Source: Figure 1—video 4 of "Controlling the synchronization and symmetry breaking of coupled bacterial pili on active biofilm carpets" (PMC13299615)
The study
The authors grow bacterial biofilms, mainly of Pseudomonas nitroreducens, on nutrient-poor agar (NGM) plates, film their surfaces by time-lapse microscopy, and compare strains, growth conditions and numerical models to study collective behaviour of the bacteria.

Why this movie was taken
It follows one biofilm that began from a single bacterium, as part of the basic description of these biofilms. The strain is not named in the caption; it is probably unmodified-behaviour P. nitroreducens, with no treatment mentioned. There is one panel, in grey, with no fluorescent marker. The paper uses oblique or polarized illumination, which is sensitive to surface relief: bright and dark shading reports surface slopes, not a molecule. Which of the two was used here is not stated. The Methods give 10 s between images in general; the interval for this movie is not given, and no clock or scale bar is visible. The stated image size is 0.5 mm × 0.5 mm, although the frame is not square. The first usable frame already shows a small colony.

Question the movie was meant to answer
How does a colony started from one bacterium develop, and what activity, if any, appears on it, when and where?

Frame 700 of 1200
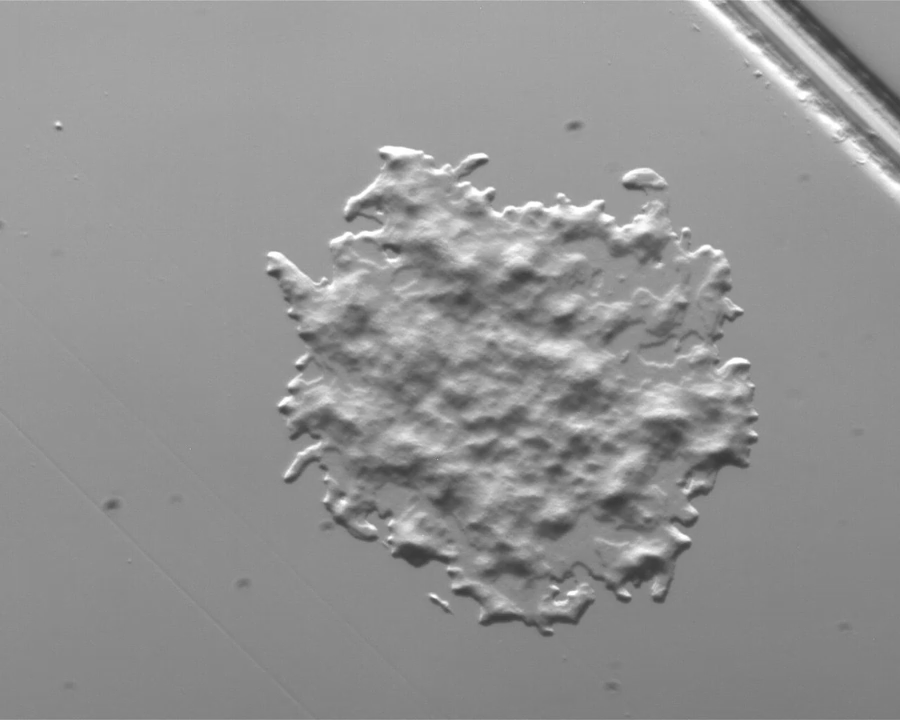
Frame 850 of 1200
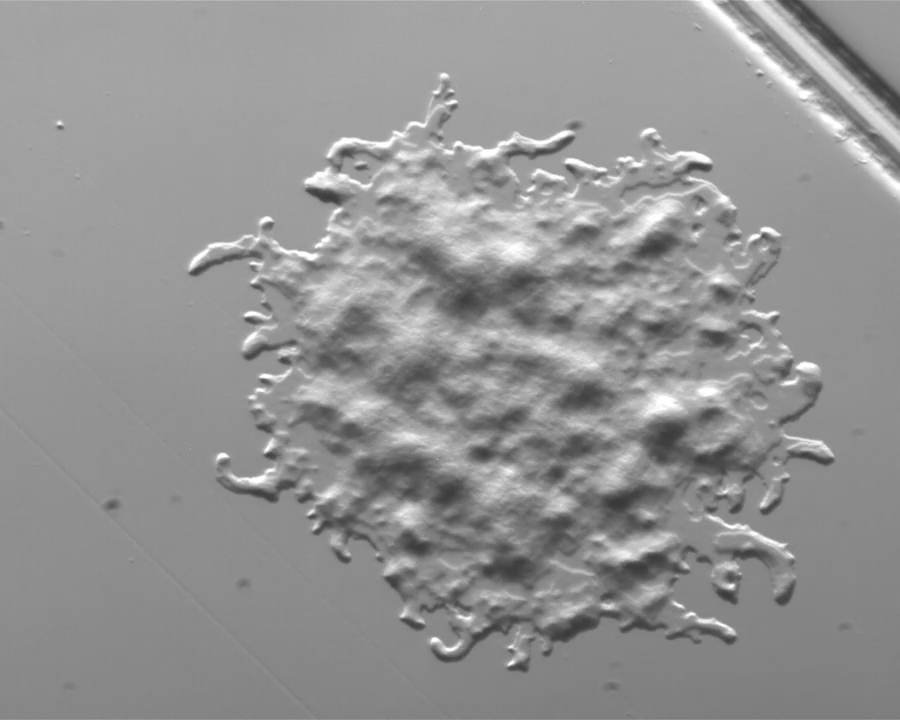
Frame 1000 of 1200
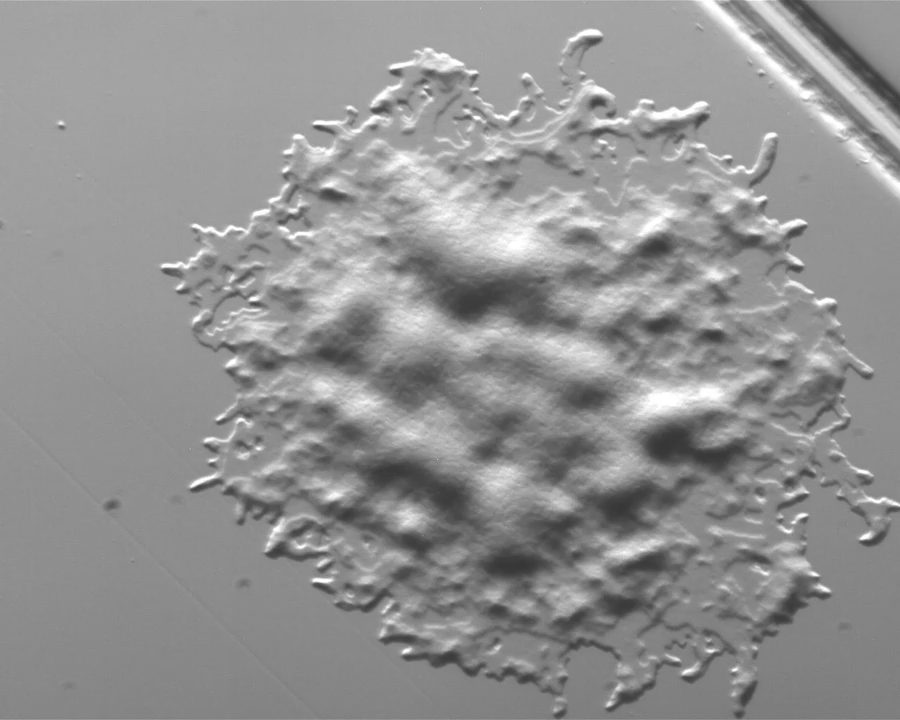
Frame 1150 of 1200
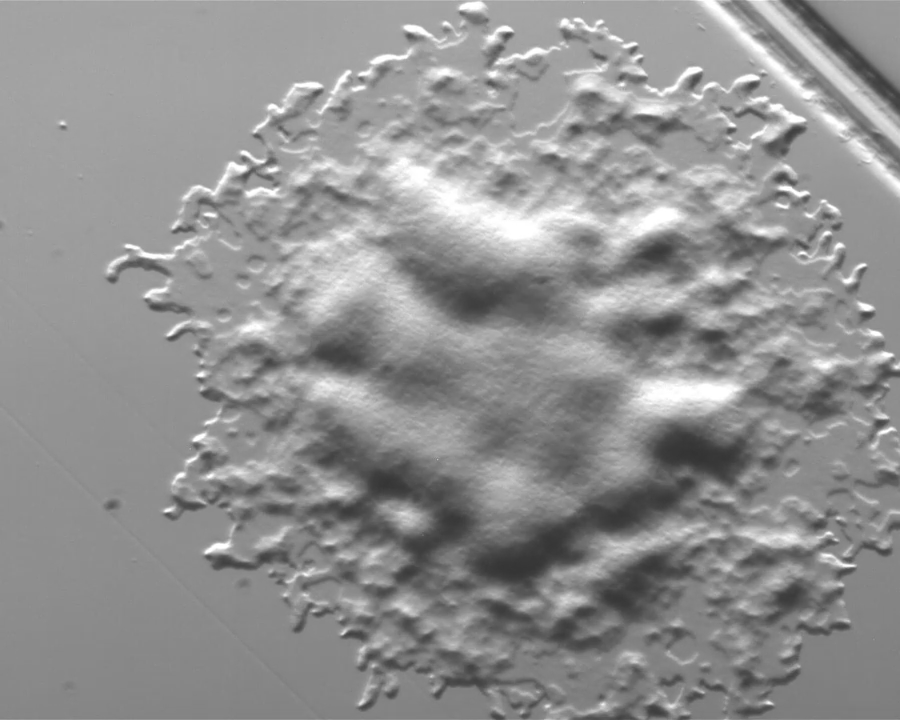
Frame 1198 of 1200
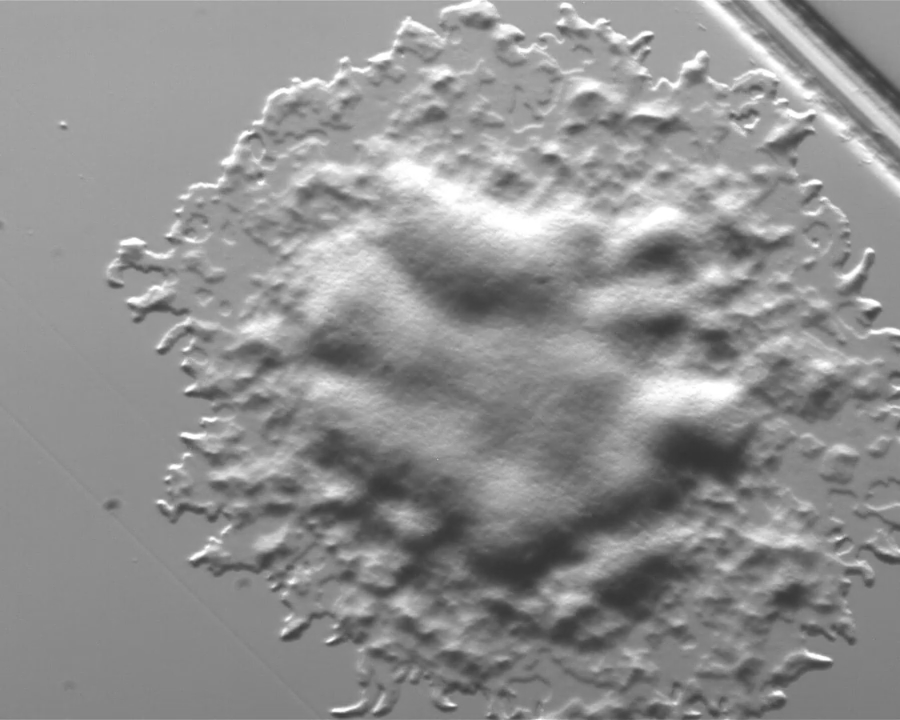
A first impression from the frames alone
Ring sources and hooked, spiral-like wave tips occur together in one living core. Seen and recorded in the notes: closed rings and crescents recur around at least two sites, some fronts end in hooks, and V-shaped fronts appear late. Established: excitable or oscillatory media can hold pacemakers and spiral cores, and cusps can form where fronts meet or cross zones of different speed. Inference: the biofilm may be such a medium, with the retained ridges breaking or bending fronts. Direction and rotation are not established here, so the spiral reading is tentative.

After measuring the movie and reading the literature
One nearly fixed spiral wave in young biofilm
Late in this film of one small bacterial colony, the surface ripples are organised by a single spiral that stays in nearly one spot for about 33 beats; most apparent closed rings there are its winding arm, and the paper already describes such waves.

What could not be shown comes first. No lasting ring source was established, the opposite spiral partner failed half of the late windows, ridge effects and pili were not tested, and an excitable medium cannot be told from an oscillatory one here. The film has at most about four real images per beat.

The spiral itself is real, in one colony and at one core, from about frame 1045 rather than from frame 1000. The late colony has a smooth plateau between steep ridges. Raw frames hide the motion, while frame differences show crescents, hooks and curled tips. After correcting repeated frames, the surface beats once every four or so real intervals.

Oblique light reports slope, so a plain ring looks like a bright upper and a dark lower arc. I used a winding test that ignores that change of sign; it separated artificial rings, spirals and straight waves, but a close pair reads as a ring. In windows sharing no frames, the one-turn spiral won in 4 of 4 after frame 1045 and in 2 of 10 before. At frames 1005 and 1037 the site looked more ring-like. The core then stays within about 6 pixels for about 33 beats. Scrambled-phase fields reached 0.65 at most, against 0.76-0.91. A first time-shuffle test overlapped one real window. Asking for the same sign and all windows together, none of 30 shuffles matched the movie.

Sparse sampling of the arm probably makes the apparent rings. Waves run outward if the beat is not aliased; the shading rule in Figure 1 supplement 1 agrees, indirectly. The late V-shaped front is a visual reading.

Hooked or spiral fronts are visible in 4 of 4 other experimental movies opened, and measured in two. Some sites in those movies also score nearly equally as rings.

The explanation is ordinary for this paper: a self-sustained spiral of its surface wave. The paper shows spirals, targets, their coexistence and links to surface flaws, and ties the waves to pili through mutants. This movie tests none of the mechanism.

What remains new is small: a measurement of one long-lived core in a movie described only as dense regions firing first. Faster filming and a count of all cores would show whether it is truly unpaired.

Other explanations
1. Slope shading of straight fronts on uneven ground (0.03): plane-wave control scores 0.17; squared phase removes shading sign flips; one-turn winding wins 4 of 4 late windows.
2. Ring pacemaker at the same site (0.03 after frame 1045): ring score 0.65-0.70 against 0.76-0.86. Before that it is not excluded and leads at frames 1005 and 1037.
3. Close +/- pair (0.03 after 1045): reads as a ring in the control. Not excluded before 1045. A distant opposite partner near (504,466): 0.3; 2 of 4 late windows.
4. Chance pattern, file repeats or drift (0.02): phase and time nulls; repeats modelled; drift at most 0.4 px.
5. Temporal aliasing (0.15): would reverse direction and turning sense, not remove the core. The interval is not stated for this movie. Bright upper and dark lower arcs, with relief lit the same way, fit outward travel under the contrast rule of Figure 1 supplement 1; that is indirect.

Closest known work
PMC13299615 (opened; the source and the nearest known): same organism and waves, spirals and targets together, spiral pairs as defects. Left as new: only a measurement of one long-lived spiral core in the single-cell colony movie. Liu et al. 2024a, pilus-driven spirals in Pseudomonas aeruginosa, known only through the source's citation; not found in searches, not opened. PMC2699541 (abstract only, not opened): Dictyostelium spirals, similar geometry, chemical signalling. PMC7314552 (abstract only, not opened): pacemakers in egg extract.

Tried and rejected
First harmonic fit was singular near 0.25 cycles. Evenly interpolated spectrum gave false side peaks, replaced by least squares. Bare-agar patch in the last window was no longer a clean background. Vertical kymographs could not give direction in the main movie. Large circles failed on fig1 video 1; small ones gave 0.84-0.89 for one-turn winding at two sites, but ring scores of 0.79-0.82 were also found beside them, as a shoulder effect. In fig3 video 1 some sites scored ring and spiral almost equally, such as 0.76 and 0.74 at (400,568). Small circles in the main movie were too noisy for ring claims. First time-shuffle test used the best of any winding and did not separate fully; replaced by the sign-specific version. Opposite partner as a firm claim: dropped.

